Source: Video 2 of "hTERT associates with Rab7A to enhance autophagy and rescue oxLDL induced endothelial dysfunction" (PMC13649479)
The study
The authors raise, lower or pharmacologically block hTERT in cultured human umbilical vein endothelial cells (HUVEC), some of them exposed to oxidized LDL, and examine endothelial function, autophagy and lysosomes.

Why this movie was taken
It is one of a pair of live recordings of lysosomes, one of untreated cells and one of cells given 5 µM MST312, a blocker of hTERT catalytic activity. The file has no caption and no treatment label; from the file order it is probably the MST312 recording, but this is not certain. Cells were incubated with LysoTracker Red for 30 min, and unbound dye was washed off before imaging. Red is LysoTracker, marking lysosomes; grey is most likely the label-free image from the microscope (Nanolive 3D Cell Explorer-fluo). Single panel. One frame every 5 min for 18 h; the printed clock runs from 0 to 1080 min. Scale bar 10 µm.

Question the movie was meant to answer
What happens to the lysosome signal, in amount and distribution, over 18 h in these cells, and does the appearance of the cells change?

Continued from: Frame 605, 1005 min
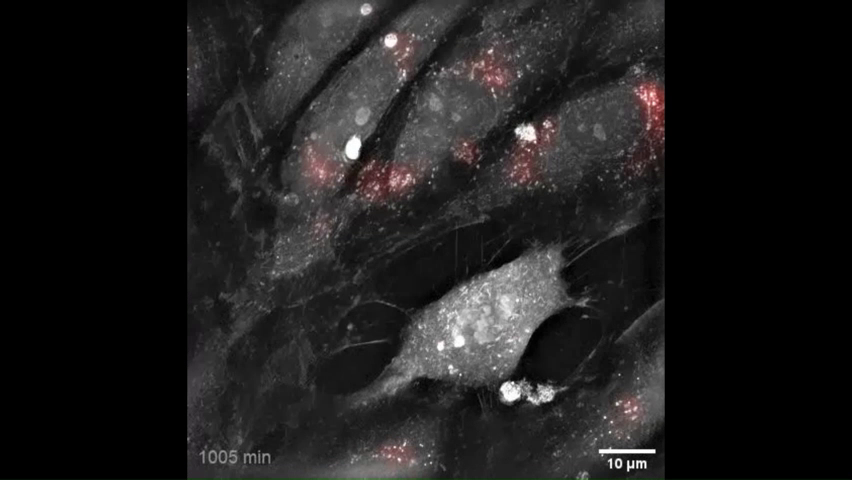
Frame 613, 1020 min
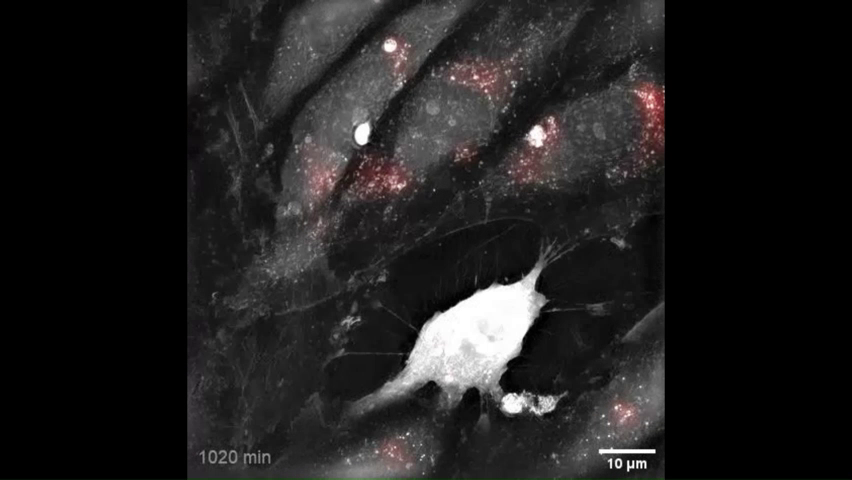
The granule-rich cell is contracting fast but has not rounded up, so division is still only a possibility. Its body shortens from roughly 35 to 28 µm while keeping its long tail. One end draws into a narrow neck held by retraction fibres, and the underside pulls into small arcs between adhesions, probably under actomyosin tension. The steepest rise in optical density comes after 1010 min, from greater thickness, concentrated cytoplasm or both. Its nucleoli can no longer be read in the saturated centre, and the irregular paler patches there are not identifiable chromosomes. Early mitosis fits, but so does stress contraction or the shrinkage that precedes apoptosis; no blebs or fragments are visible. Faint LysoTracker spots appear near its dense granules, so the earlier absence was probably masking.

Beside it, the smooth arcs bounding the gaps give way, leaving fine straight fibres.

The left-hand cell draws its front lysosomes into a band along the nucleus. The right-hand cell's dense body moves about 2 µm and again overlaps its lysosomes, reopening uptake without proving it.

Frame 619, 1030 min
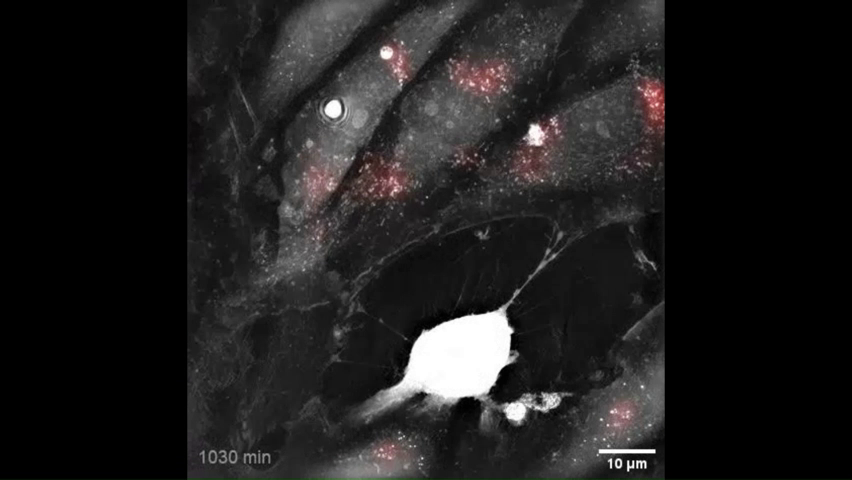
The granule-rich cell is now rounding up quickly, which makes early mitosis more likely but still unproven. Its body shortens from about 28 to 21 µm in 10 min, close to the size and pace of the cell that divided earlier. The narrow neck pulls in first, leaving a thin, beaded retraction fibre by 1025 min. The opposite tail is still broad and attached, so adhesions are being released unevenly while cortical actomyosin probably contracts. Saturation hides chromosomes and any LysoTracker. One small protrusion on its flank is not the widespread blebbing expected in apoptosis, but stress contraction remains possible.

On the upper cell, a dense sphere travels about 7 µm away from the cell border and develops diffraction rings by 1030. It therefore probably lies above the focal plane on the cell surface, which favours attachment over engulfment.

The left-hand cell repacks its front lysosomes from a band into a compact group, while its small group near the nucleus dims. The main pools still retain LysoTracker.

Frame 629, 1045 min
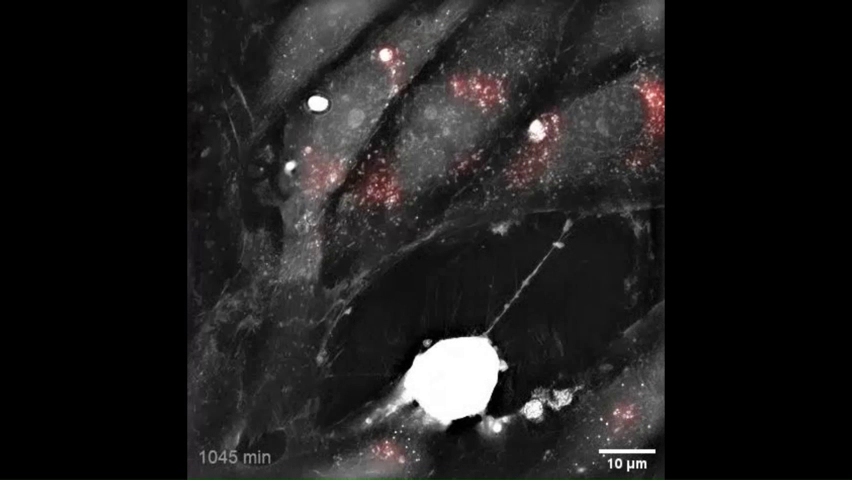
The granule-rich cell is completing its rounding, but now forms surface blebs that make mitosis less secure than I suggested at 1030 min. Its long axis shortens from about 21 to 18 µm and its body shifts about 4-5 µm away from the long retraction fibre, which resolves from several strands into one straight, beaded thread. Its tail thins into separate dense spots, so adhesion is weakening there too. Two round protrusions about 2 µm across appear by 1040; by 1045 at most one small remnant persists there, while a flank protrusion remains. Cortical contraction probably drives cytoplasm through weak membrane-cortex attachments. A few blebs can accompany division, but the earlier dividing cell rounded up without any and showed only one small one, at its pole, during cleavage. Apoptosis or stress remains possible; the body has not fragmented, and saturation hides chromosomes and LysoTracker.

The left-hand cell's small lysosome group regains signal, so its dimming was not lasting loss. The right-hand cell's lysosomes line up in a band beside its nucleus, still retaining dye.

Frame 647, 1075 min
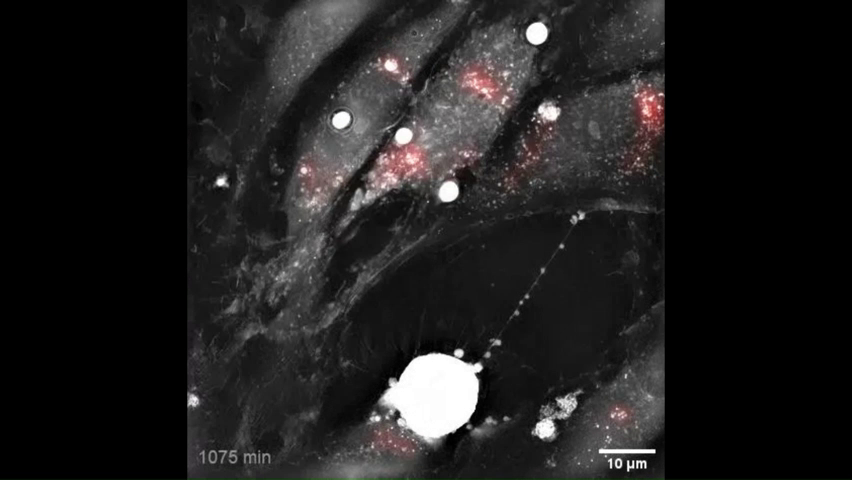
The granule-rich cell finishes rounding but does not divide, so mitosis is now less secure. Its body becomes a nearly smooth sphere about 15-16 µm across by 1070 min. By 1075 it has been dense for nearly an hour but compact for only about 30 min; the earlier cell cleaved 25-30 min after becoming both. By density it is late, by shape it is only just overdue. Several blebs swell by 1055 and mostly shrink back by 1060, with small ones recurring by the fibre. This fits repeated cortical tearing and repair. Its long fibre becomes a thinner string of beads, probably by membrane pearling. Delayed mitosis, stress or early apoptosis all remain possible; the cell has not fragmented.

The left-hand cell now contracts abruptly. From 1065 to 1075 its cytoplasm grows denser, its rear margin retracts to open a gap, and its rear lysosomes jump about 7 µm forward in the last 5 min, brighter than before. Three dense spheres about 4 µm across appear at its edges by 1075, either settled debris or its own blebs. Its lysosomes thus retain LysoTracker as the cell changes shape, so the contraction is not accompanied by dye loss.

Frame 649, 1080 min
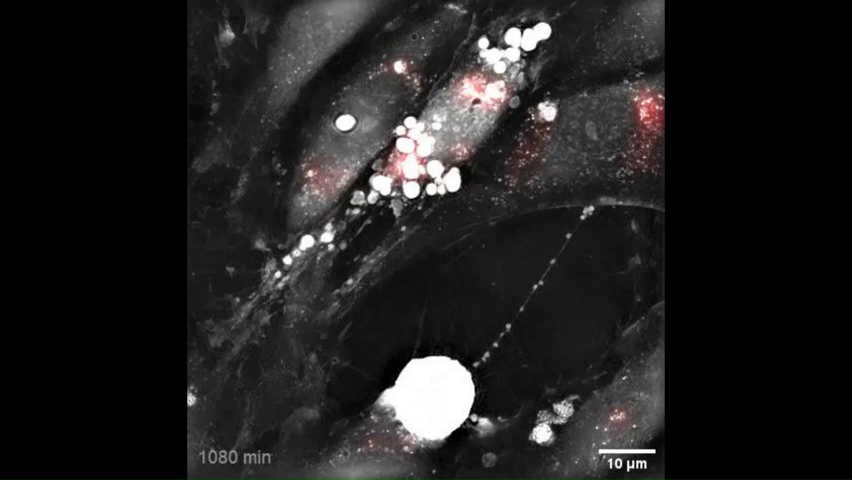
The left-hand cell now probably enters the execution phase of apoptosis. Within 5 min clusters of dense, round blebs, mostly 2-3 µm across, erupt at both ends of its narrowing body, and its tail breaks into a row of beads. The spheres at its edges at 1075 were therefore more likely its own first blebs than settled debris. In other apoptotic cells, caspase cleavage of ROCK1 is needed for forceful contraction and blebbing [PMC8087448]. Its nucleus cannot be read and no caspase is marked, so another blebbing death is possible.

Its lysosomes keep clear LysoTracker signal between the blebs, which argues against wholesale lysosomal rupture as the trigger, though not against limited leakage.

The granule-rich cell remains a sphere about 15 µm across, uncleaved, with fewer blebs, so its fate is unresolved. Neighbours stay spread and labelled. Over 18 h, lysosomes gathered into groups and the field's LysoTracker fell to about a quarter before recovering to nearly half. MST312 at around 5 µM can also inhibit topoisomerase II and kill some cancer lines [PMC6172206], but one death among so few cells cannot be assigned to it.

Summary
Endothelial lysosomes are acidified by the V-ATPase, which lets them trap LysoTracker, and motors on microtubules reposition them. At 0 min two cells carry many discrete perinuclear lysosomes while the upper neighbour has few. From 65-80 min these pools gather into groups, which then repeatedly disperse and repack. By 555 min each rich cell has one group ahead of its nucleus and one behind, probably through dynein and kinesin transport plus nuclear movement. Meanwhile the field's LysoTracker signal falls to about a quarter of its early level by 700 min, then recovers to nearly half. The upper cell loses detectable signal after 185 min apart from brief returns, and shows groups at both ends of its nucleus from about 680-765.

One cell rounds at 645-655, cleaves by 680 and has respread into two daughters by about 720. The granule-rich cell contracts from about 985 and is a compact sphere by 1045-1070, but remains uncleaved at 1080. The left-hand cell contracts from 1065 and erupts in blebs by 1080. This is probably apoptosis, although no caspase is marked. Its lysosomes remain labelled between the blebs.

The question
The movie answers this partly. Distribution is clearest: scattered lysosomes at 0 min become reversible juxtanuclear groups, seen at 80, 555 and 1005. Amount declines: total signal is steady for two hours, drops mostly between 200 and 600 min, and stays below half at the end. Discrete spots also blur into haze. They sharpen for single time points at 185 and 315, so focus accounts for much of the haze and some of the loss. Bleaching, leakage and reduced acidity cannot be separated.

In the paired recording, probably the untreated one, spots stay discrete for 18 h and the signal fluctuates without lasting decline, ending about double its start. Unavoidable dye decay is therefore less likely to be the whole cause, if the imaging settings matched. Each field holds only a few cells, some entering and leaving, and no treatment label is shown, so the difference cannot be assigned to MST312. Appearance changes through migration, division, rounding and a blebbing death. No division or death was evident in the sampled frames of the paired field.

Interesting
First, the main nucleolus becomes rounder in the left-hand cell by about 275-415 min and less clearly in the upper cell, while the right-hand cell's stays irregular. In the paired recording, one followed nucleus has more numerous, lobed nucleoli that also become more compact late on. Reduced ribosomal RNA synthesis can reshape nucleoli, but fusion or focus could too. My confidence is low. Z-stacks with fibrillarin labelling and 5-ethynyl uridine incorporation, in treated and control cells, would test it.

Second, the upper daughter keeps a LysoTracker-positive cluster at 695 while its sister shows almost none. Unequal inheritance could give sisters different degradative capacity, but focus or acidity may hide lysosomes. My confidence is low. LAMP1-GFP with LysoTracker, imaged in three dimensions through many divisions, would separate lysosome number from acidity.

Third, the granule-rich cell stays rounded and blebs without cleaving. By density it has outlasted the earlier cell's division about twofold, but by compact shape only slightly, so a mitotic delay is possible and unproven. At micromolar doses MST312 also inhibits topoisomerase II and can trigger DNA damage and apoptosis in some cancer lines [PMC6172206], so neither this cell nor the dying one would point to telomerase alone. H2B-GFP, a DNA-damage marker and a caspase-3 reporter, with longer recording and low-light, vehicle, MST312 and hTERT-knockdown conditions, would separate these and test phototoxicity.

